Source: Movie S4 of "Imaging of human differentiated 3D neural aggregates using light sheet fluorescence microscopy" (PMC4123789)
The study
The authors build an open-source light sheet microscope and use it to image 3D aggregates of neural cells differentiated from human stem or progenitor cells, fixed and live.

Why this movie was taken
It is the control for the live/dead assay, an aggregate in medium only (Hibernate, ambient CO2), without the oxidant tBHP used in the companion movie. The aggregate sits in a FEP tube, not tightly held, so it may move. By the caption, green is NucView 488 (caspase-3 substrate, reports apoptosis) and red is MitoView 633 (mitochondrial dye dependent on membrane potential, stains viable cells). The frames carry no labels, so the displayed colour assignment cannot be confirmed from them. Single panel, 16× objective, probably maximum projections of full stacks. Stacks were taken every 10 min for a stated 16 h; the file has 70 frames, about 11.5 h at that interval, so exact timing is unsure. No scale bar or clock. Which human cell source was used is not stated.

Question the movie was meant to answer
How do the caspase-3 and mitochondrial signals behave in an untreated aggregate during long-term light sheet imaging, and where in it?

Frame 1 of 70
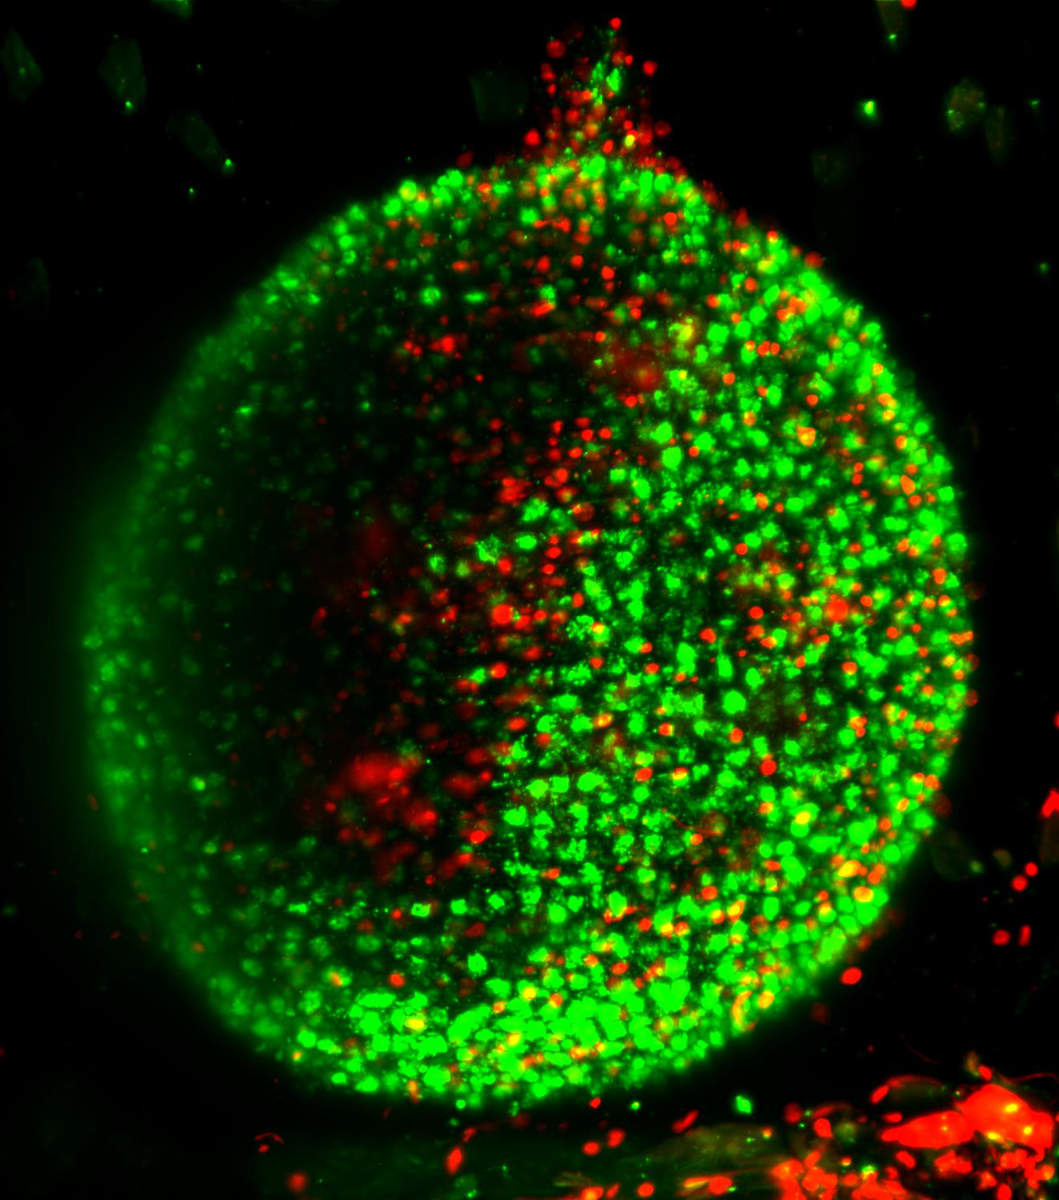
This aggregate is a ball of human neural cells, probably neurons, glia and remaining progenitors, that lives without blood vessels, so oxygen and nutrients reach its core only by diffusion. In viable cells, respiration keeps mitochondria polarised and they accumulate MitoView. In apoptosis, active caspase-3 cleaves NucView and frees its dye to bind DNA, lighting up the nucleus. Without tBHP, the movie tests how much death arises from culture, medium and imaging alone.

At the start, the aggregate already holds two mostly separate cell populations, as expected if polarised mitochondria and active caspase-3 exclude each other, which similar dyes show in cancer cells (PMC6123436). Many cells carry a granular signal that fills cell-sized bodies and packs densely at the rim, as expected of polarised mitochondria. Others carry smooth, compact ovals, as expected of condensed nuclei; these are scattered among the first population, and dominate the tuft of loosely attached cells at one pole and the detached material nearby. I therefore read the granular signal as MitoView and the compact one as NucView, the reverse of the caption's colours. This frame alone cannot confirm that, but in the companion tBHP movie compact bodies multiply while granular signal falls, as this reading predicts. On it, a largely viable aggregate has background apoptosis and probably sheds dying cells. A few cells show both signals, either early apoptosis or overlap in projection. The dim half and centre probably reflect light lost in tissue, so they do not establish a dead core.

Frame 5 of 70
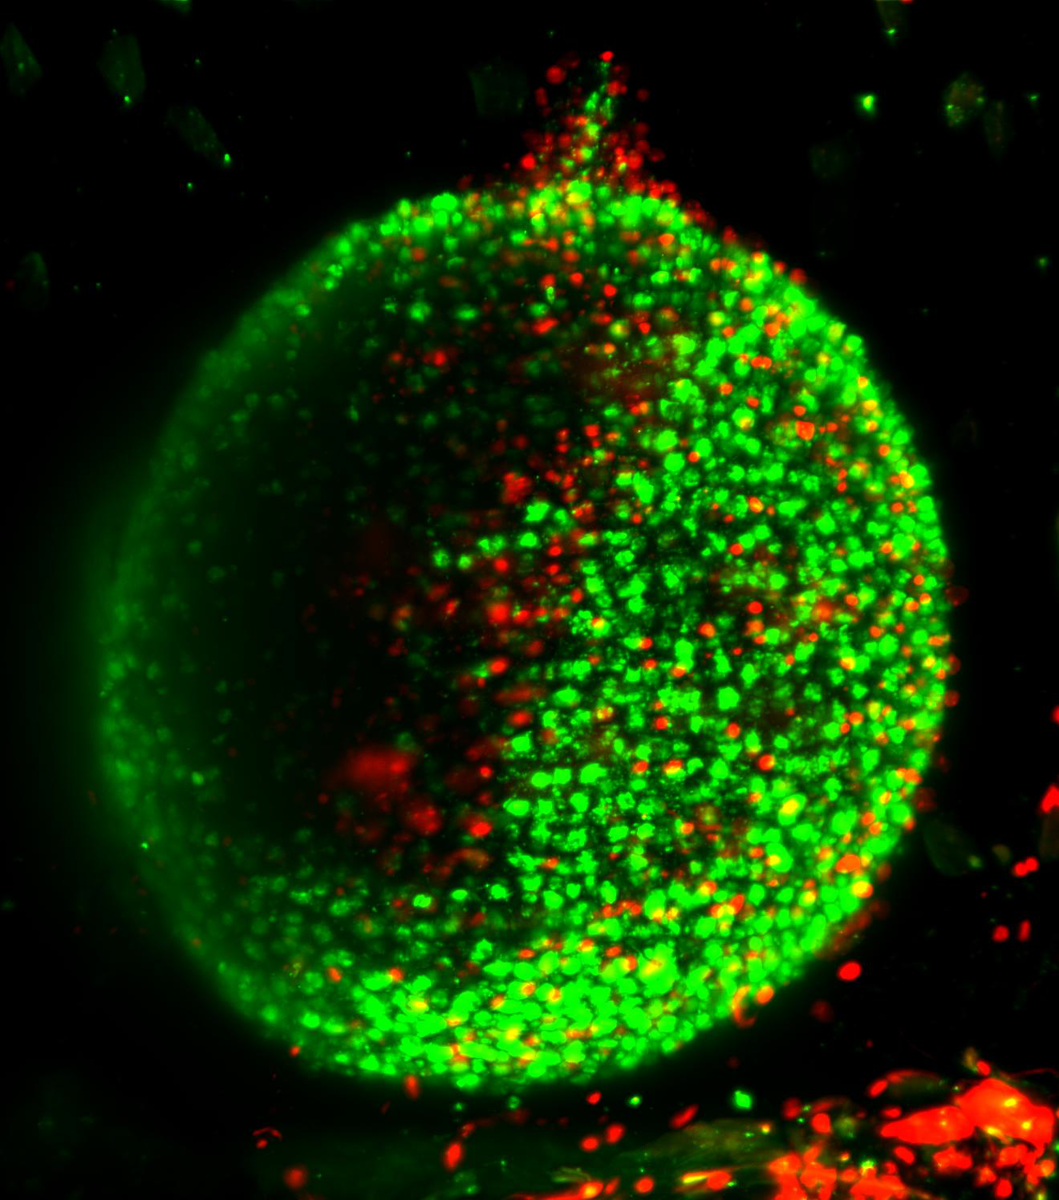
The aggregate is compacting. Over about 40 minutes at the stated interval its diameter falls by roughly 3%, nearly all of it after the second stack, and it shortens about twice as much along the axis through the tuft as across it. The rim moves inward on all sides and the tuft follows its pole, while the detached material nearby shifts far less, so drift of the whole field cannot explain it. Recognisable cells keep their neighbours as they draw together, so the tissue is contracting as a connected sheet and mass rather than losing its outer layer. Actomyosin tension across cell junctions is a likely cause, but water loss to slightly hypertonic medium would look similar.

A few NucView-type cells now stand slightly proud of the rim, probably loosely attached dying cells left behind as the living surface withdraws. The MitoView-type signal remains strong. There is no wave of new apoptosis: fewer compact bodies are visible than at the start, chiefly because deep ones in and beside the dim half have faded. Denser tissue scattering more light, or bleaching, could explain that.

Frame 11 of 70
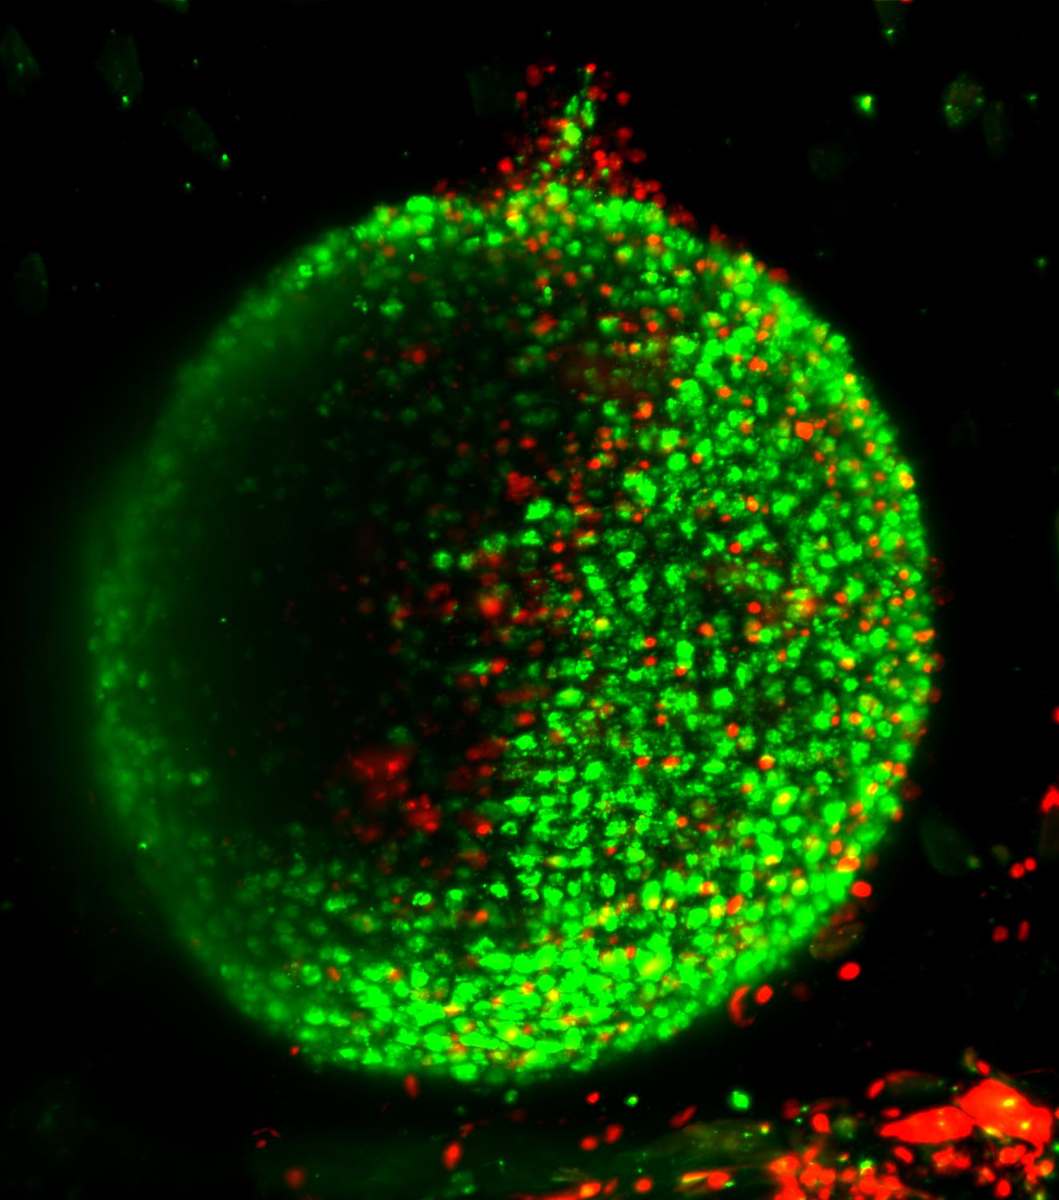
The aggregate's compaction has slowed sharply. Over roughly an hour its diameter falls by only about 1%, and the mass instead shifts sideways, most clearly at the tuft pole. The tuft and the cells beneath it move together toward the dim half, while many cells in the middle barely move. Cells still keep their neighbours, so this looks like a slight roll or settling of an intact, loosely held aggregate plus residual contraction, rather than cell migration.

The retreating rim exposes a NucView-type cell and a large, faint body beside it. Both stay fixed, like the detached material, and the cell loses its apparent MitoView overlap as the living layer withdraws. That overlap was therefore probably projection, though lost membrane potential is possible. Some cells I described as left behind may likewise be stuck to the tube or to debris; others do follow the rim.

NucView-type signal falls rather than rises: the same nuclei dim by about 15%, and the faintest drop from view. Faint detached bodies dim too, so bleaching or weaker illumination probably contributes and this need not be clearance of dying cells. The MitoView-type signal persists at the rim, so most cells there probably remain viable.

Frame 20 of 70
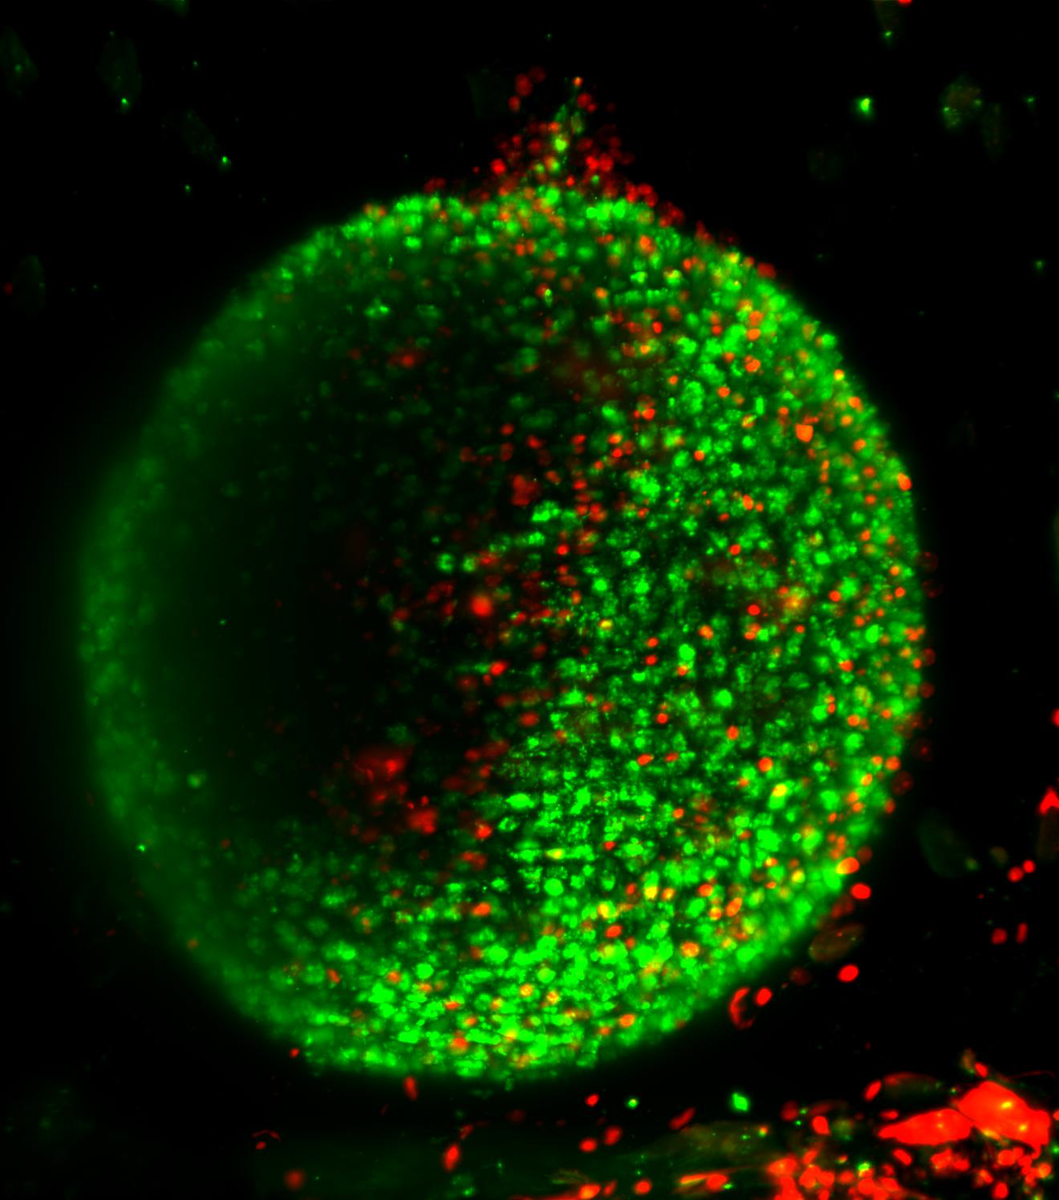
The living layer is losing MitoView-type signal, while apoptosis shows no clear rise. Over about 90 minutes, granular signal falls by roughly 15% in the upper and middle bright half and by about 10% in the brightest lower region; the strand inside the tuft also fades. Grains become easier to see within many cell bodies, but these were too bright to resolve before, so this does not show mitochondria fragmenting. Cells may be partly depolarising or exporting dye. Fainter free bodies outside the tissue dim by about 10% as well, however, so bleaching or weaker illumination could account for much of the loss.

NucView-type nuclei mostly keep their places and brightness. A handful brighten, most clearly one beside an already bright nucleus in the bright half; it may be newly apoptotic or coming into clearer view. Several at the rim lose their overlap with MitoView as the surrounding signal weakens, so they stand out more without being newly apoptotic.

Compaction has essentially stopped: both side rims shift slightly toward the dim half while the diameter stays nearly constant, so the loosely held aggregate is now drifting or rolling rather than contracting.

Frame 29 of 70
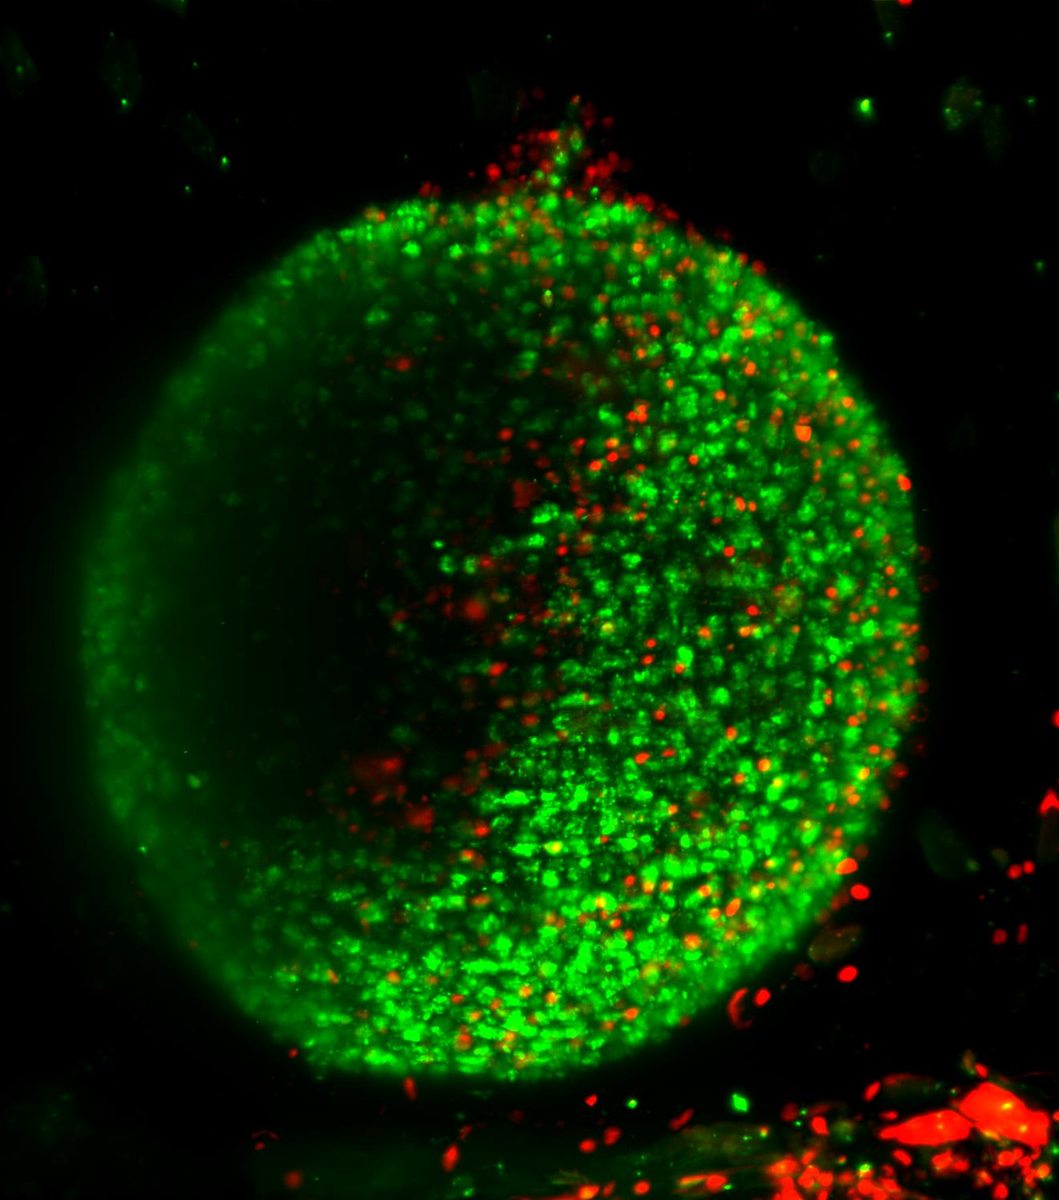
The compact, NucView-type signal is weakening rather than spreading, so the movie still shows no rise in apoptosis over this roughly 90-minute interval. The deeper clusters near the dim half fade gradually, as do cells in the tuft and some just outside the rim, while the brightest nuclei and detached material stay bright. The same nuclei remain in place about a tenth dimmer, so this is mostly fading of existing cells. Dying cells may be losing DNA-bound dye as their nuclei break down, or sinking out of clear view. Faint detached bodies dim too, which makes bleaching or weaker illumination a likely contributor; the brightest material is clipped and would not reveal it.

The granular, MitoView-type signal changes less than before, falling by only about 5% in the upper and middle bright half, while the lower region stays strong.

The tuft shortens and slumps toward its pole, and the rim beneath it moves slightly inward while the opposite rim barely shifts. The diameter falls by about 0.5–1%, so slow contraction is beginning again, with the loose cells settling onto the pole.

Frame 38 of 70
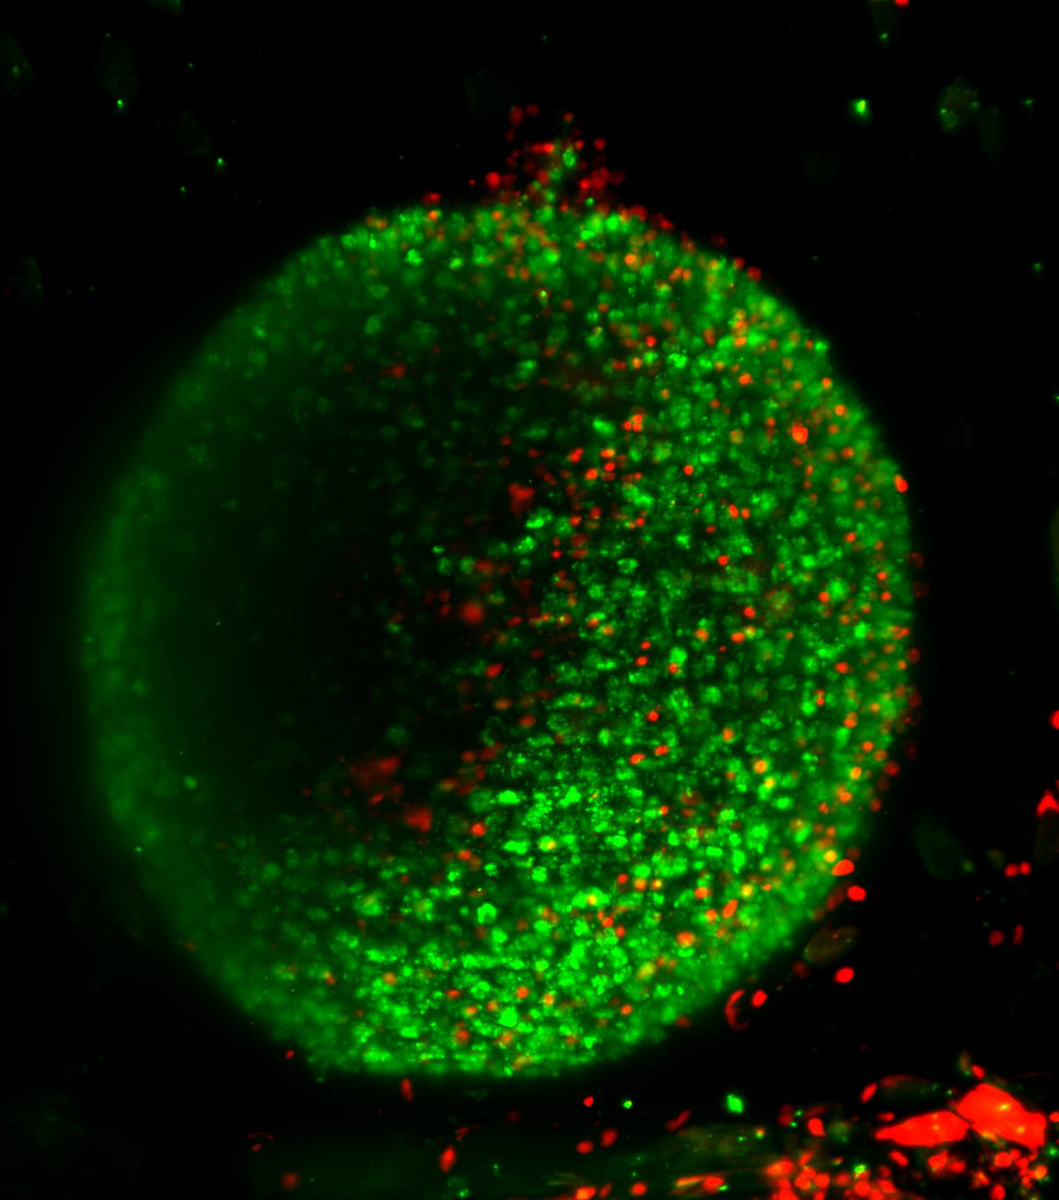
The aggregate's contraction is picking up again: over about 90 minutes its diameter falls by 1–1.5%, with the tuft pole moving furthest inward and the bright-side rim following. Cells keep their neighbours, so the tissue is shortening rather than losing its surface, probably under junctional tension.

The living layer keeps losing granular, MitoView-type signal, slowly and without an abrupt collapse, while apoptosis still does not visibly spread. Cell bodies dim by about a tenth across the upper bright half and along the side rim, and slightly less in the lower region, which stays strongest. Cells may be somewhat less polarised or losing dye, but fainter free bodies outside dim at least as much, so bleaching or weaker illumination could explain the fade.

Most compact, NucView-type nuclei persist beside the same neighbours, and the deep clusters change little, so their earlier fading has slowed. Rim nuclei stand out more mainly because the surrounding signal weakens.

The tuft rides down with its pole and its central strand shortens slightly. Detached material now shifts sideways with the aggregate, so small lateral shifts need not mean rolling.

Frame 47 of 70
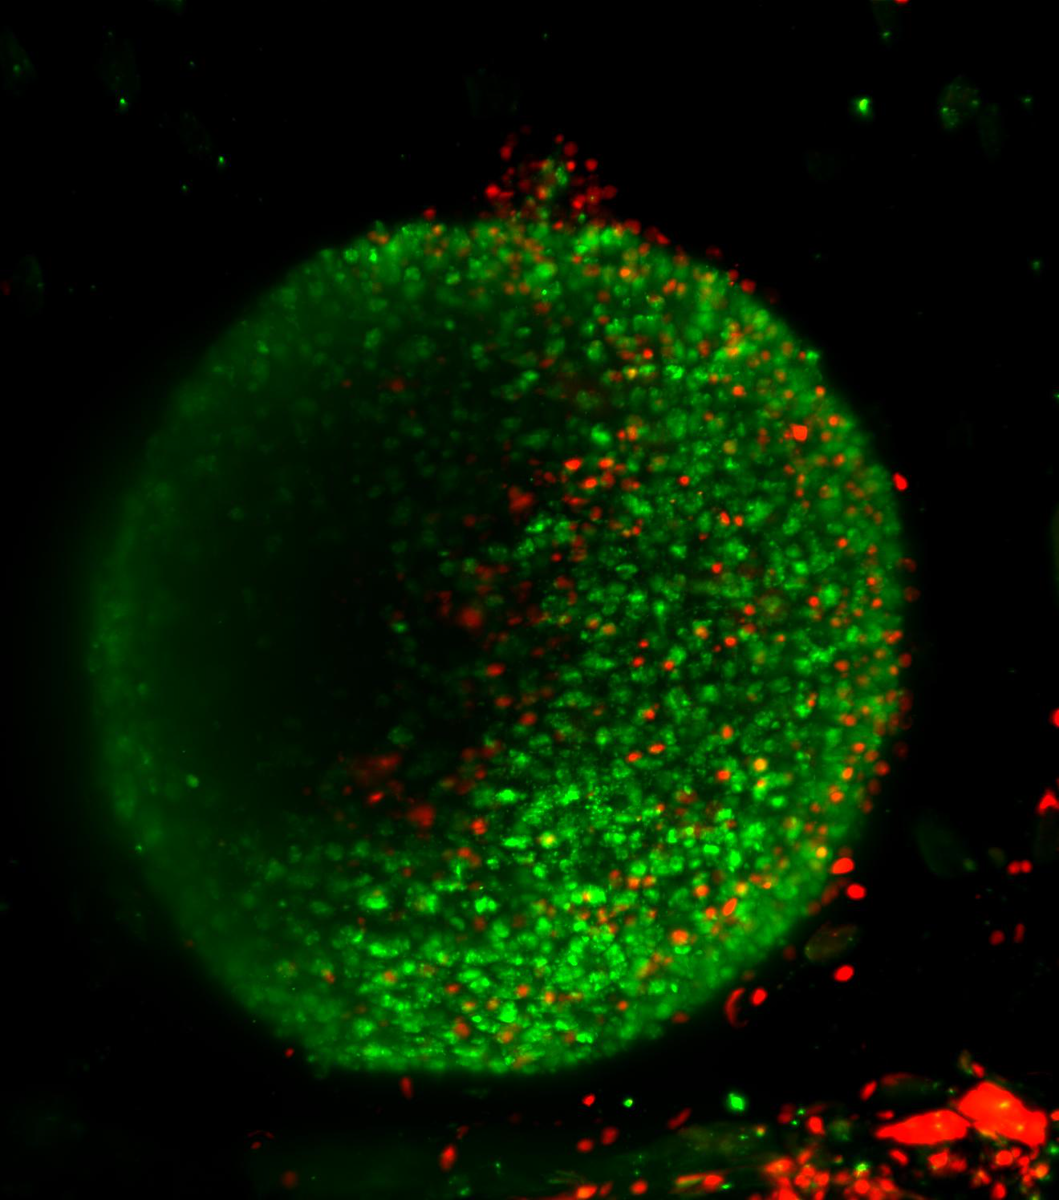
The aggregate is contracting faster than in the previous interval. Over about 90 minutes at the stated interval its diameter falls by roughly 2%, gradually, with most of the retreat at the tuft pole and bright-side rim. The detached material holds its place, so the tissue itself is moving. Cells keep their neighbours, consistent with sustained junctional tension, though water or volume loss would look similar. The tuft rides down with its pole and flattens, while one bright NucView-type cell stays put and now stands clear of the receding rim, probably held to something outside the living layer.

Granular MitoView-type signal falls by about a tenth in all regions, including the lower one, which still remains strongest. A decline in polarisation or dye retention would look like this, but free bodies outside fade by a similar amount.

A few NucView-type bodies beside the deep clusters brighten. They could be newly apoptotic cells, but contraction may simply have brought them into clearer view; no wave of death spreads from them.

